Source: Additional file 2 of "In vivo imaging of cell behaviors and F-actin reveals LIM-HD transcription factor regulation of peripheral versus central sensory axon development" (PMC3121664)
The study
The authors film single Rohon-Beard (RB) neurons in living, anaesthetised zebrafish embryos to follow axon behaviour and F-actin, and test what LIM-HD transcription factors do in it. RB cell bodies lie in the dorsal spinal cord. Each neuron has ascending and descending central axons, which run lengthwise within the spinal cord, and a peripheral axon, which leaves the cord to innervate the skin.

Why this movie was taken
It is part of the basic description of peripheral axon development in wild-type embryos. Two RB neurons are labelled by mosaic expression of membrane-targeted GFP (GFP-CAAX, under the -3.1ngn1 regulatory element), shown in greyscale; it outlines the whole cell and does not report F-actin. Single panel, confocal projections, dorsal-lateral view, anterior left. Frames are 1:15 to 1:30 min apart, between about 18 and 21 hours post-fertilization; the printed clock runs from 0 to 192.5 min. Scale bar 25 µm.

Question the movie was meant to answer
Where on each neuron does the peripheral axon arise, and how do the neuron's processes behave over time?

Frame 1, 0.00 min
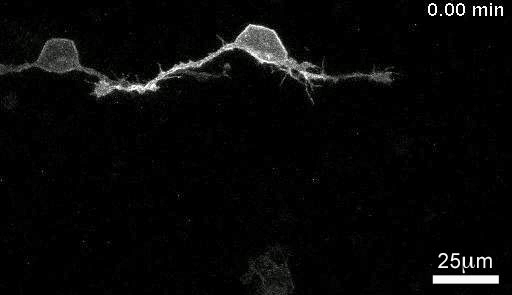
Rohon-Beard neurons are the embryo's first touch-sensing cells. From a cell body in the dorsal spinal cord, each sends ascending and descending central axons lengthwise to carry signals within the cord, and a peripheral axon that must leave the cord and grow to the skin, where it will arborize as the sensory ending. One cell thus has to build axons that obey different guidance cues, and the movie asks where the peripheral one starts: at the cell body or along a central axon.

At about 18 hours, both neurons have already laid down their central axis, with processes leaving opposite ends of each cell body. The posterior neuron's descending axon reaches roughly 40 µm and ends in a filopodia-bearing growth cone, so it is probably still extending. Between the cells, the anterior neuron's descending axon and the posterior neuron's ascending axon run together; a fainter process with a bulbous tip diverges there, but membrane label alone cannot assign it to either cell.

Neither neuron shows a definite peripheral axon yet. The posterior neuron does bear a cluster of fine protrusions where its descending axon leaves the cell body, the longest reaching about 10 µm ventrally. These are candidate initiation sites, though most may be exploratory filopodia that retract.

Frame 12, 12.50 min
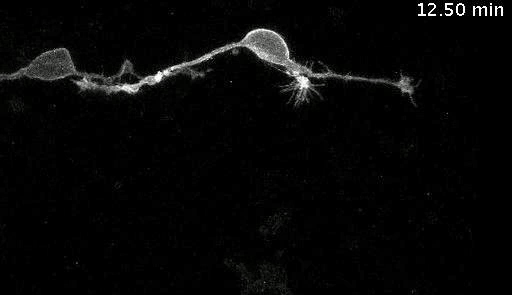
The posterior neuron is probably beginning its peripheral axon, at the base of the descending central axon rather than directly on the cell body. At first, fine filopodia extended and vanished between frames along the proximal axon. From about 6 minutes they became concentrated ventrally, and by 12.5 minutes they radiate from one bright knot about 10 µm from the cell body, its centre roughly 4 µm below the axon shaft. This looks like a nascent growth cone that gathers separate protrusions into one site. Local actin assembly, followed by microtubule entry, would explain such consolidation, but GFP-CAAX reports only packed membrane. It could still retract.

Meanwhile the descending growth cone keeps moving posteriorly, gaining roughly 6–8 µm, mostly in the first half, so a new outgrowth site forms without halting central growth. The faint process between the neurons has shortened and lost its bulbous tip. The anterior neuron has a small dorsal protrusion on the shared axon stretch, of uncertain ownership, but no clear peripheral axon.

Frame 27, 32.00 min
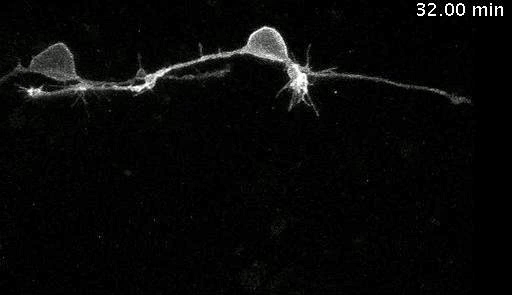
The posterior neuron is committing to its ventral outgrowth site while both of its central axons extend quickly. The knot at the base of the descending axon has persisted for about 20 minutes, thickening into a wedge joined to the axon, with its longest filopodia pointing ventrally. Individual filopodia turn over but the site remains, making a peripheral axon more likely. It has advanced little, perhaps because it is still building a shaft or finding a way out of the cord.

By contrast, its central growth cones each travel about 20 µm, roughly 1 µm/min. The ascending one passes beneath the anterior cell body, probably following that neuron's axon.

The faint process between the cells, unassigned earlier, is probably the anterior neuron's descending axon: it matches that cell's dimness and has re-extended posteriorly, after pausing. Fine ventral filopodia are prominent by 29 minutes near that axon's base, mirroring the posterior neuron's site, but the passing ascending axon could own them.

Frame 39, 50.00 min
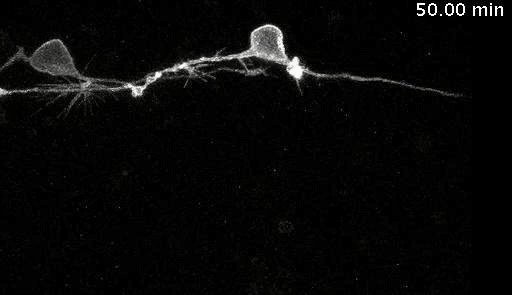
The posterior neuron is withdrawing its ventral outgrowth, so my earlier reading that it was committing to this site was premature. Filopodia were still abundant at 35 minutes, but by about 41 most were gone, and by 47 the wedge had shrunk into a dense knob on the descending axon. Its brightness probably reflects membrane packing as the protrusion collapses. One short ventral filopodium at 50 minutes leaves room for another attempt.

Meanwhile, this neuron's ascending axon, whose tip has grown out of view anteriorly, sprouts filopodia about 20 µm from the cell body: single ones from 41 minutes, a small ventral cluster by 50. This may be a new candidate site.

The ventral fan near the base of the anterior neuron's descending axon grows, with filopodia exceeding 10 µm. Because it stays put after the neighbour's growth cone passes, and is similarly dim, it probably belongs to the anterior neuron. That cell's descending axon gains roughly 12 µm, nearing the posterior cell body, so initiation appears exploratory and reversible while central growth continues.

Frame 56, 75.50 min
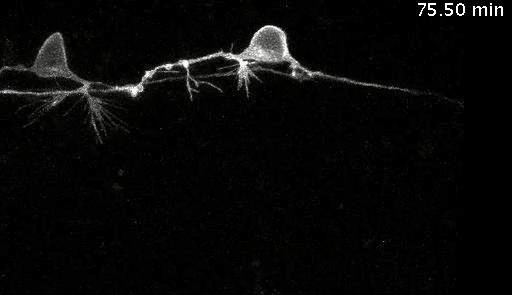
The posterior neuron is trying one peripheral site after another. The cluster on its ascending axon, about 20 µm from the cell body, sends ventral filopodia out to roughly 15 µm by 54.5 min, then gathers them onto a short common stalk by 62. This stalk is still branching at 71 but sparser by 75.5, so it too may be failing. A third site appears where the ascending axon leaves the cell body: a small swelling with a filopodium at 71 min becomes a dense ventral fan within five minutes. The old knob on the descending axon meanwhile shrinks to a faint remnant. Sites may be competing for a limited supply of membrane or cytoskeletal components, but the overlap in time is only suggestive.

The anterior neuron's fan persists and, late in the interval, becomes a ventral tuft with filopodia reaching about 20 µm, now its strongest peripheral candidate. Its descending axon advances beneath the posterior cell body and probably joins that neuron's descending axon.

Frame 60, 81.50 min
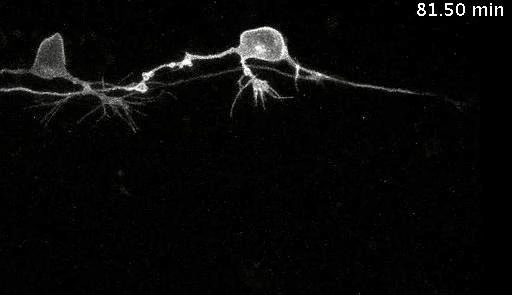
The posterior neuron now shifts its outgrowth to the newest site, the strongest peripheral-axon candidate so far. Within about 6 minutes, the ventral fan where the cell body meets its ascending axon becomes a short shaft carrying a filopodia-rich growth cone, whose centre moves roughly 8 µm ventrally. This differs from earlier failed fans because a stalk forms as the tip advances, probably as microtubules enter and the membrane behind the tip narrows. As the cell body rounds up, the shaft emerges from its lower anterior corner, separate from the ascending axon, suggesting an origin directly on the cell body.

The competing site on the ascending axon fails: its branched stalk is a single process by 77 min, shortens steadily and leaves a swelling by 81.5. A brief dorsal filopodium there also retracts. The timing fits competition but doesn't prove it.

A ventral protrusion near the descending axon's base shows exploration continues there. The anterior neuron's tuft gathers around a centre displaced posteriorly and ventrally from its axon, resembling a growth cone, while its more anterior filopodia persist.

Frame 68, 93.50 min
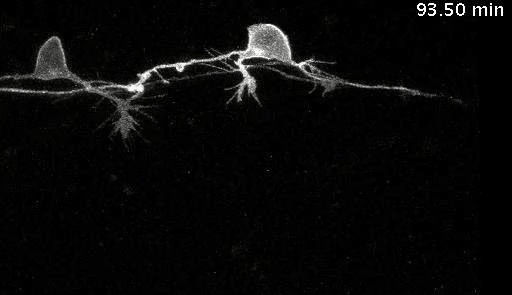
The anterior neuron now has the more convincing peripheral axon. Its broad tuft has resolved into one compact growth cone that turns ventrally, away from the central tracts. The anterior filopodia disappear by about 89 min, and the growth cone's centre moves roughly 9 µm ventrally by 93.5, trailing a stalk from the descending axon. This is clear branching from a central axon rather than the cell body, probably as actin-driven exploration narrows into microtubule-supported advance.

The posterior neuron's strongest candidate stalls instead. Its growth cone swings from posterior to anteroventral and extends a long ventral process at 92 min, but that shortens by 93.5 with little net advance. The shaft survives, so this looks like searching more than collapse. As the cell body reshapes, the shaft and ascending axon now appear to share a root, so my assignment to the cell body itself is uncertain.

Filopodia multiply again at its descending axon's base. The dim expansion just beyond is probably the anterior neuron's descending growth cone, following that axon.

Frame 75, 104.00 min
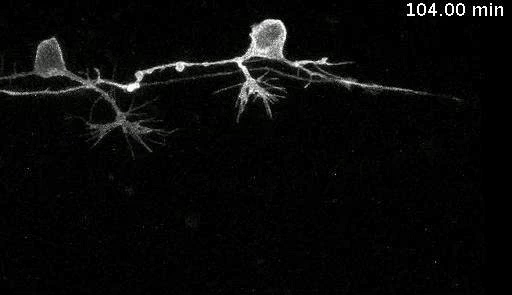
Both neurons are consolidating a single peripheral shaft, but their tips are now spreading more than advancing. In the anterior neuron the stalk from the descending axon thins into a clean, smooth shaft. By 104 min its compact growth cone has split into two filopodia-rich lobes, one pointing anteriorly and one posteriorly. This could be a first bifurcation, or sideways sampling of a boundary such as the cord's edge or the skin, neither of which is labelled.

The posterior neuron's candidate recovers from its stall: its narrow, shifting tip broadens from about 98 min into a fan with long filopodia, though its centre moves only slightly ventrally. Filopodia around its root disappear, as do those on the failed ascending-axon site, leaving bare swellings, so protrusion is becoming confined to the tip. The root stays at the junction of cell body and ascending axon.

At the descending axon's base, scattered filopodia thin to a few processes, the longest pointing posteriorly. The anterior neuron's dim expansion probably continues along that axon.

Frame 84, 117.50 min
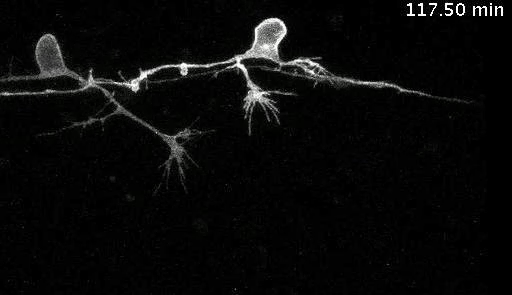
The anterior neuron's peripheral axon now branches and extends, resolving the earlier ambiguity: the two-lobed growth cone was a true bifurcation. The posterior lobe takes over as the leading growth cone by 107 min and travels roughly 12 µm posteroventrally by 117.5, a little over 1 µm/min, leaving a straight, smooth shaft. The anterior lobe loses its dense fan but survives as a slender, filopodia-bearing branch that lengthens anteriorly. The branch point stays put, consistent with a microtubule-supported shaft behind an actin-driven tip. By 116 the leading cone divides again into posterior and ventral lobes, perhaps starting the skin arbor, though the skin is unlabelled.

The posterior neuron's cone also spreads into opposing lobes around 107–110 min, but these draw back into one compact, ventrally pointing fan by 116. Splitting is therefore reversible. At its descending axon's base, protrusions persist as a tangle without a ventral shaft.

Along that descending axon, two dim swellings pass each other at about 108 min. The anterior neuron's descending growth cone keeps moving posteriorly at about 0.7 µm/min. The other, traceable since about 90 min, moves anteriorly at about 1 µm/min, so it is probably the ascending growth cone of a third labelled neuron whose cell body lies out of view. Central RB axons fasciculate with one another (PMC5397401).

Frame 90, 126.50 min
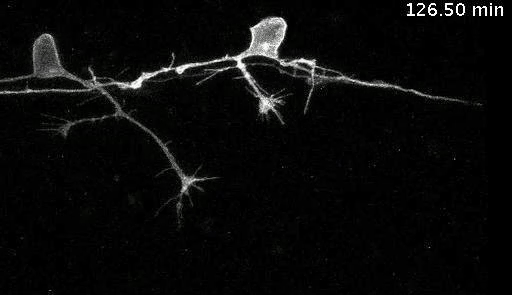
The anterior neuron undoes its newest split and sends one lobe onward. The ventral lobe carries the growth cone roughly 12 µm farther in the first 4–5 minutes, faster than before. The posterior lobe thins to a bare, curved process by 120.5 min, then shortens to a small stub, so my suggestion that this division started the skin arbor was premature. Membrane and cytoskeleton are probably being withdrawn from the losing lobe. After about 122 min the winning cone nearly pauses, though a fine process probes ventrally from it. The earlier anterior branch gathers its slender tip into a fan with little net extension, suggesting it remains viable.

The posterior neuron's peripheral axon gains only about 4–5 µm posteroventrally, but its shaft lengthens and persists. Protrusion is not confined to that tip. A swelling on the ascending axon, nearer the anterior neuron than the failed site, sends out a ventral filopodium at 119–122 min that soon withdraws; the failed site itself raises only a dorsal filopodium from 123.5 min. The descending axon's base extends ventral processes from 119 min, leaving one of nearly 20 µm. Its candidate axon has therefore not silenced other sites.

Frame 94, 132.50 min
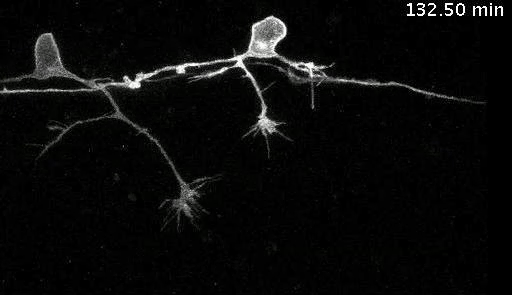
The posterior neuron's peripheral axon is now making steadier progress, strengthening its claim over the rival sites. Its growth cone turns from posteroventral to nearly straight ventral and gains roughly 7 µm, while the shaft behind it lengthens and narrows, probably as microtubules follow the actin-driven tip. At its root, however, several filopodia thicken into a bright, anteriorly directed process about 15–18 µm long, a possible side branch. At the descending axon's base, the long ventral process largely withdraws by 128–131 min and a comparable one stands there by 132.5, so this site is still exploring without building a shaft. Just beneath it, the dim ascending growth cone of the probable third neuron comes abreast of the posterior edge of the cell body, still moving anteriorly along the shared central tract.

The anterior neuron's leading cone puts out an anteroventral lobe around 129.5 min, then draws it back into one broad fan, gaining only about 5–6 µm. Its anterior branch resumes growth: the fan resolves into a slender tip that curves ventrally, extending roughly 10 µm and leaving a small side process. The branch therefore remains viable, and both arms now head ventrally, as expected of axons growing toward the unlabelled skin.

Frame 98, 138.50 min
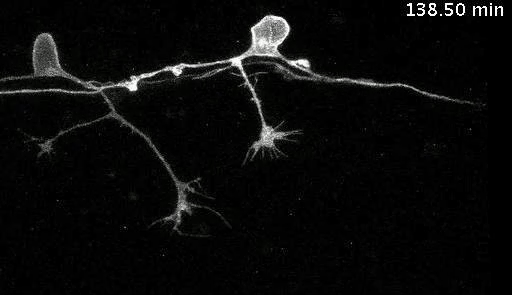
The posterior neuron is clearing protrusions from its rival site while its peripheral axon keeps growing. At the base of the descending axon, the long ventral process is gone by 134 min and the remaining filopodia collapse into a smooth knob by 138.5, probably as their membrane is pulled back and packed together. Earlier sites have rebounded, so this need not be final. The anterior process at the root thins and fades, making it a less likely side branch; what remains is hard to separate from the neighbour's central axon. The peripheral growth cone gains about 5 µm, mostly early, then spreads into posterior and anteroventral lobes. Short filopodia still sprout from the proximal shaft.

The anterior neuron's leading cone elongates ventrally and its compact fan opens into several slender processes, perhaps another attempt to branch. Its anterior branch briefly forks as its side process enlarges, then loses the bare ventral tip and regathers into one small cone by 137 min. The ventral turn I noted there was therefore transient, with no net extension.

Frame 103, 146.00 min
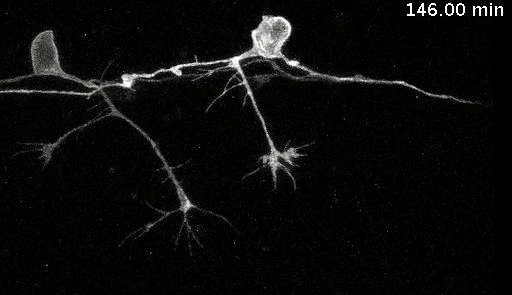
The posterior neuron keeps extending its peripheral axon. Its growth cone advances ventrally and slightly posteriorly by roughly 8–10 µm at a fairly even pace, probably as microtubules extend the shaft behind the actin-driven tip. From about 143 min the cone buds a posterior lobe, distinct by 146; earlier splits here regathered, so this one may too. The proximal shaft is not yet quiet: short filopodia give way by 144.5–146 min to a forked, anteroventral process about 15–20 µm long, a possible collateral. The knob at the descending axon's base shrinks after a small flicker of protrusion, supporting retirement of that site.

The probable third neuron's ascending growth cone leaves the shared descending axon at about 140 min and passes beneath the posterior cell body as a dim fan, taking its own path a few micrometres ventral to the cell. It is therefore a separate axon, not a protrusion of the posterior neuron.

The anterior neuron's leading cone pauses and spreads. It loses its posterior filopodia by 141.5 min, narrowing to a compact node that stays in place while slender processes radiate from it. The anteroventral one roughly doubles in length and develops a small swelling, perhaps a nascent branch. Its older anterior branch sprouts longer filopodia without clear advance. By 146 min fine filopodia also appear along this peripheral shaft and near its branch point, so consolidated shafts remain able to protrude.

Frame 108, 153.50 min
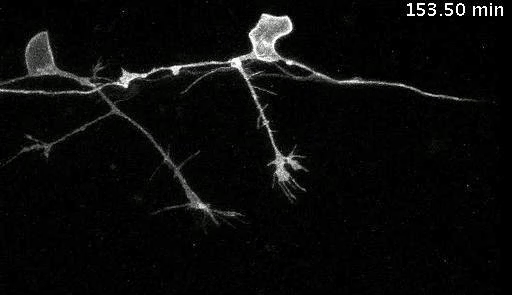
The anterior neuron abandons its nascent anteroventral branch and redirects its leading growth cone. The swelling on that process is lost and the process shortens by roughly half, while protrusion shifts to the posterior side. The compact node becomes a wedge that moves about 5 µm posteriorly, mostly after 149 min, probably as cytoskeleton and membrane are redeployed to the favoured side. The older anterior branch sends a slender tip farther anteriorly, though its cone body hardly advances. A filopodium from the leading shaft lengthens and curves until 152 min, then shortens.

The posterior neuron's cone gains roughly 5 µm ventrally. Its posterior lobe persists beside the main cone without becoming a separate branch. The forked process on its proximal shaft is gone by 150.5 min, so it was not a lasting collateral. A neighbouring process near the root lengthens anteriorly, then shortens, and fresh filopodia appear along the shaft by 153.5 min. The swelling on the ascending axon nearer the anterior neuron also becomes spiky, so protrusive capacity persists away from the tip.

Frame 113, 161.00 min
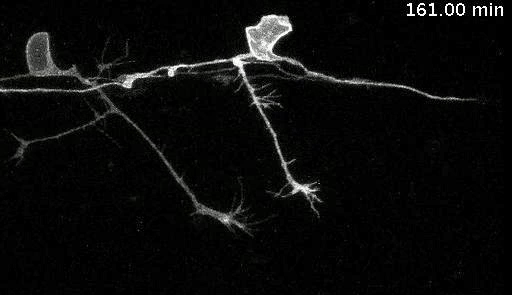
The posterior neuron steers its peripheral axon by committing to one long exploratory process. By 156.5 min a thin posteroventral extension reaches roughly 25 µm beyond the growth cone. Its base thickens by 158, and the cone shifts into it by 159.5 as the far end withdraws. Probably this process gained enough adhesion to draw the cytoskeleton after it. The posterior lobe shrinks to a short spur, and the old ventral lobe dwindles to a trailing filopodium. The cone gains about 10 µm overall. Its proximal shaft still protrudes, with a posterior filopodial cluster by 161.

The two neurons' peripheral growth cones now come within filopodial reach. The anterior neuron's leading cone turns posteriorly and gains roughly 10 µm, and at 159.5 min its long filopodium and the neighbour's trailing one come within about 1–2 µm in projection; the neighbour's is drawn back by 161. Whether they touch cannot be told.

The anterior branch advances about 10 µm, mostly before 157 min, then pauses with a forked tip. The dorsal tuft near the anterior neuron's central axon lengthens and branches, while the neighbouring swelling loses its spikes, so protrusion away from the tips remains local and transient. The third neuron's dim growth cone crosses the posterior neuron's peripheral shaft by about 155 min and continues anteriorly.

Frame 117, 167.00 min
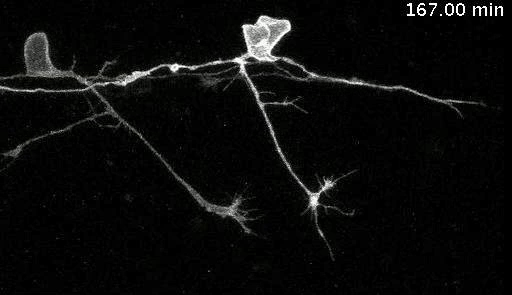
The posterior neuron is probably starting to branch its peripheral axon. Its growth cone rounds up by 162.5 min, advances about 7–8 µm posteroventrally overall, then splits. By 167 the membrane has condensed into a small node bearing a tufted posterodorsal lobe and a thin ventral process of roughly 23 µm. Earlier splits here collapsed, so neither arm is secure. On the proximal shaft, the filopodial cluster resolves into one forked posterior process, a renewed candidate collateral.

The anterior neuron's leading cone stops growing ventrally just after meeting its neighbour's filopodia. At 162.5 min it sends a fine filopodium about 20 µm long to within about 1–2 µm, in projection, of the neighbour's cone, then begins to withdraw it by 164, and the cone's centre shifts 2–3 µm dorsally. Peripheral RB axons repel each other on contact in other work (PMC5397401), so this meeting could have halted the cone, but the projection cannot prove that they touched. Its anterior branch creeps forward a few micrometres, while the dorsal tuft shortens.

The posterior neuron's descending axon shows a small distal fork from 164 min, either its own branch or a neighbour's axon diverging. Its cell body becomes two-lobed with a membrane seam, probably folding, since RB neurons are normally postmitotic.

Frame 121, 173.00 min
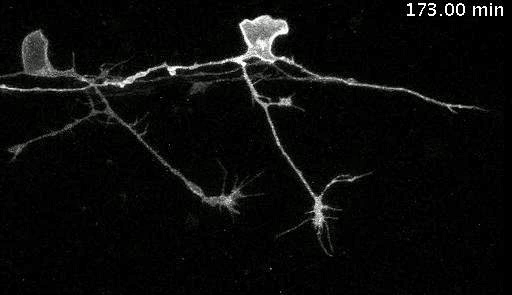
The posterior neuron is favouring the ventral side of its split growth cone while keeping the other arm as a thin process. By 170 min the cone body begins lengthening into the base of the ventral process as its far end shortens, and by 173 the cone's centre has moved about 6–7 µm ventrally. The posterodorsal arm loses its tuft and becomes slender and curved, extending until 170 and then slightly shortening. This is probably unequal allocation of membrane and cytoskeleton, though the arm could still become a branch. On the proximal shaft, the forked process condenses into a spiky, growth-cone-like tip by 173, strengthening it as a candidate collateral.

The anterior neuron's leading cone stalls: ventral processes withdraw, filopodia fan dorsally and posteriorly, and its centre shifts slightly dorsally. Its anterior branch pauses too, while new filopodia sprout from the leading shaft.

The posterior cell body's seam disappears by 170, supporting folding over division. The descending axon's ventral fork shrinks to a stub, favouring a transient protrusion over a diverging neighbour.

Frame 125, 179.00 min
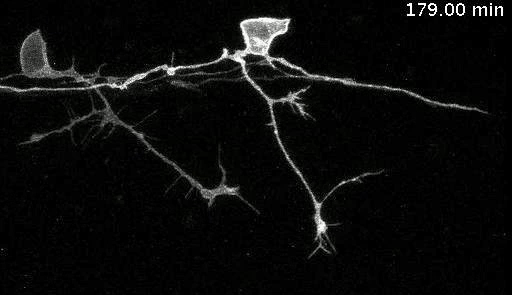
The posterior neuron is strengthening two peripheral branches. The candidate collateral on its proximal shaft keeps its stalk while the spiky tip opens into two filopodia-rich lobes by 177.5–179 min. The shaft becomes kinked at this junction, perhaps because the collateral is gripping and pulling. At the distal split, the thin posterodorsal arm briefly shortens around 176 min, then straightens and re-extends, as expected of a stabilising branch. The main cone's dense centre shifts about 5 µm ventrally, but its filopodial front barely advances, suggesting that the cytoskeleton is catching up with an existing leading edge.

The anterior neuron shifts from tip growth to protrusion along its length. Filopodia burst out just below the peripheral branch point from 174.5 min, then line both arms by 179. Its anterior branch retracts about 8–10 µm, while the leading cone loses most posterior filopodia and thickens a dorsal process without advancing.

The posterior neuron's descending-axon stub vanishes, confirming a transient protrusion there.

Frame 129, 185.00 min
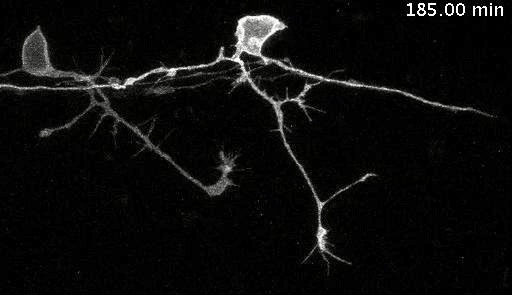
The anterior neuron is turning its leading peripheral axon sharply dorsally. The thin dorsal process on its stalled cone forks by 180.5 min, then gathers a dense filopodial fan by 183.5–185, while the posterior-pointing processes withdraw and the old cone smooths into a bend. Cytoskeleton and membrane are probably moving into the new arm. The cone has drifted dorsally ever since its filopodia met the neighbour's at about 160 min, so a delayed repulsive response is possible, but no contact is visible now and simple searching would look the same. Its anterior branch retracts several more micrometres to a bare bulb, and the filopodial burst near the branch point thins.

The posterior neuron's collateral splits into two slender arms. The dorsal one elongates until it overlaps the descending central axon by 182 min, but this projection cannot show contact. The junction shifts slightly posteriorly, consistent with pulling by the collateral. Anterior filopodia appear on the proximal shaft from 182 min and become a tuft by 185. The main cone probes ventrally and its dense centre advances about 4–5 µm, while the posterodorsal arm shortens slightly and its tip thickens.

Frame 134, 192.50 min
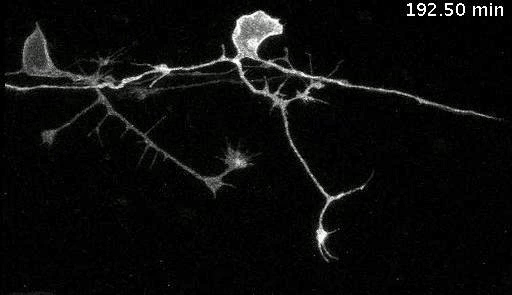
The anterior neuron turns its dorsal detour into a true arm. The growth cone advances about 4–5 µm posterodorsally and opens into a radial fan, its stalk thins, and the old bend sharpens into a node with short filopodia. Its anterior branch stops retracting and its bare bulb becomes spiky, so it could still resume growth.

The posterior neuron reshapes more than it extends. Its distal branch point shifts posteriorly and slightly dorsally by a few micrometres as the ventral segment bows, probably because the arms pull unequally. The main cone's filopodial front draws back about 4–5 µm. On the proximal shaft the anterior tuft lengthens, then vanishes by 191 min, while filopodia gather around the collateral junction. The third neuron's ascending growth cone, still moving at about 1 µm/min, has come within about 15–20 µm of the anterior neuron's peripheral root, trailing a faint unbranched axon.

At the end, the anterior neuron's peripheral axon arises from its descending central axon, and the posterior neuron's from the junction of cell body and ascending axon. The posterior neuron reached its site after abandoning two others; the anterior neuron kept one site, refining a long-lived filopodial fan into a shaft. New protrusions on the posterior descending axon show that competence persists elsewhere.

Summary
Each Rohon-Beard neuron builds unbranched central axons and a branching peripheral axon under different growth rules. At 0 min both neurons have central axons but neither has a definite peripheral one. The posterior neuron's central growth cones extend at up to about 1 µm/min, while filopodia test several sites: the descending axon's base (6–47 min), then the ascending axon about 20 µm from the cell body (41–81 min). A third site, where the ascending axon meets the cell body, appears at about 71 min, forms a shaft by 81.5 and eventually holds. The anterior neuron instead keeps one site: a fan on its descending axon, prominent from 29 min, becomes a ventral shaft by 93.5 and bifurcates by about 107. Peripheral growth cones then pause, turn, split and often reabsorb one lobe. A dim ascending growth cone, probably of a third labelled neuron out of view, meanwhile travels anteriorly along the tract (90–192.5 min). By 192.5 min both peripheral axons are branched, and the posterior one also has a proximal collateral. Local actin protrusion followed by microtubule entry probably turns a trial into a shaft, but GFP-CAAX reports neither.

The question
The movie answers this partly on origin and clearly on behaviour. The anterior neuron's peripheral axon branches from its descending central axon, roughly 10 µm from the cell body at 93.5 min and 15–20 µm later, as the cell body draws away; the 132.5, 161 and 192.5 min frames agree. The posterior neuron's arises at the junction of cell body and ascending axon. At 81.5 min it seems to leave the cell body itself, but by 132.5 it shares a root with the axon, so a direct cell-body origin is unproven. Central axons grow without lasting branches, mostly steadily, though the anterior neuron's descending axon first shortens and pauses. Peripheral axons start from reversible filopodial trials, at several sites in one cell and one persistent site in the other, and then branch. Two cells cannot show how common each origin is.

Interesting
1. Outgrowth sites may compete within one cell. The posterior neuron's ascending-axon site collapses as its final shaft forms (75.5–81.5 min), yet its descending-axon base still protrudes at 132.5 and 192.5, so any inhibition is incomplete. Confidence is moderate for the timing, low for the cause. Test: laser-ablate the winning shaft and ask whether failed sites regrow; image microtubule plus ends.

2. The two neurons' peripheral filopodia come within about 1–2 µm in projection at 159.5 and 162.5 min. The anterior neuron's leading cone, which had just gained about 10 µm, then stops growing ventrally, drifts dorsally, and turns sharply by 180–185 min. Peripheral RB axons repel each other on contact (PMC5397401), but a substrate cue would also fit. Confidence is moderate for the sequence, low for the cause, since touch is not resolved. Test: ablate the posterior neuron beforehand; image both in different labels with skin marked.

3. Peripheral branches arise in two ways: growth-cone splitting (anterior, 104–117 min; posterior, from 167) and a collateral from the established shaft (posterior, 161–179), whose junction kinks as though under tension. Both modes are known for RB peripheral axons (PMC5397401). Confidence is high for the branching modes, low for tension. Test: sever the collateral and measure shaft recoil; image F-actin.

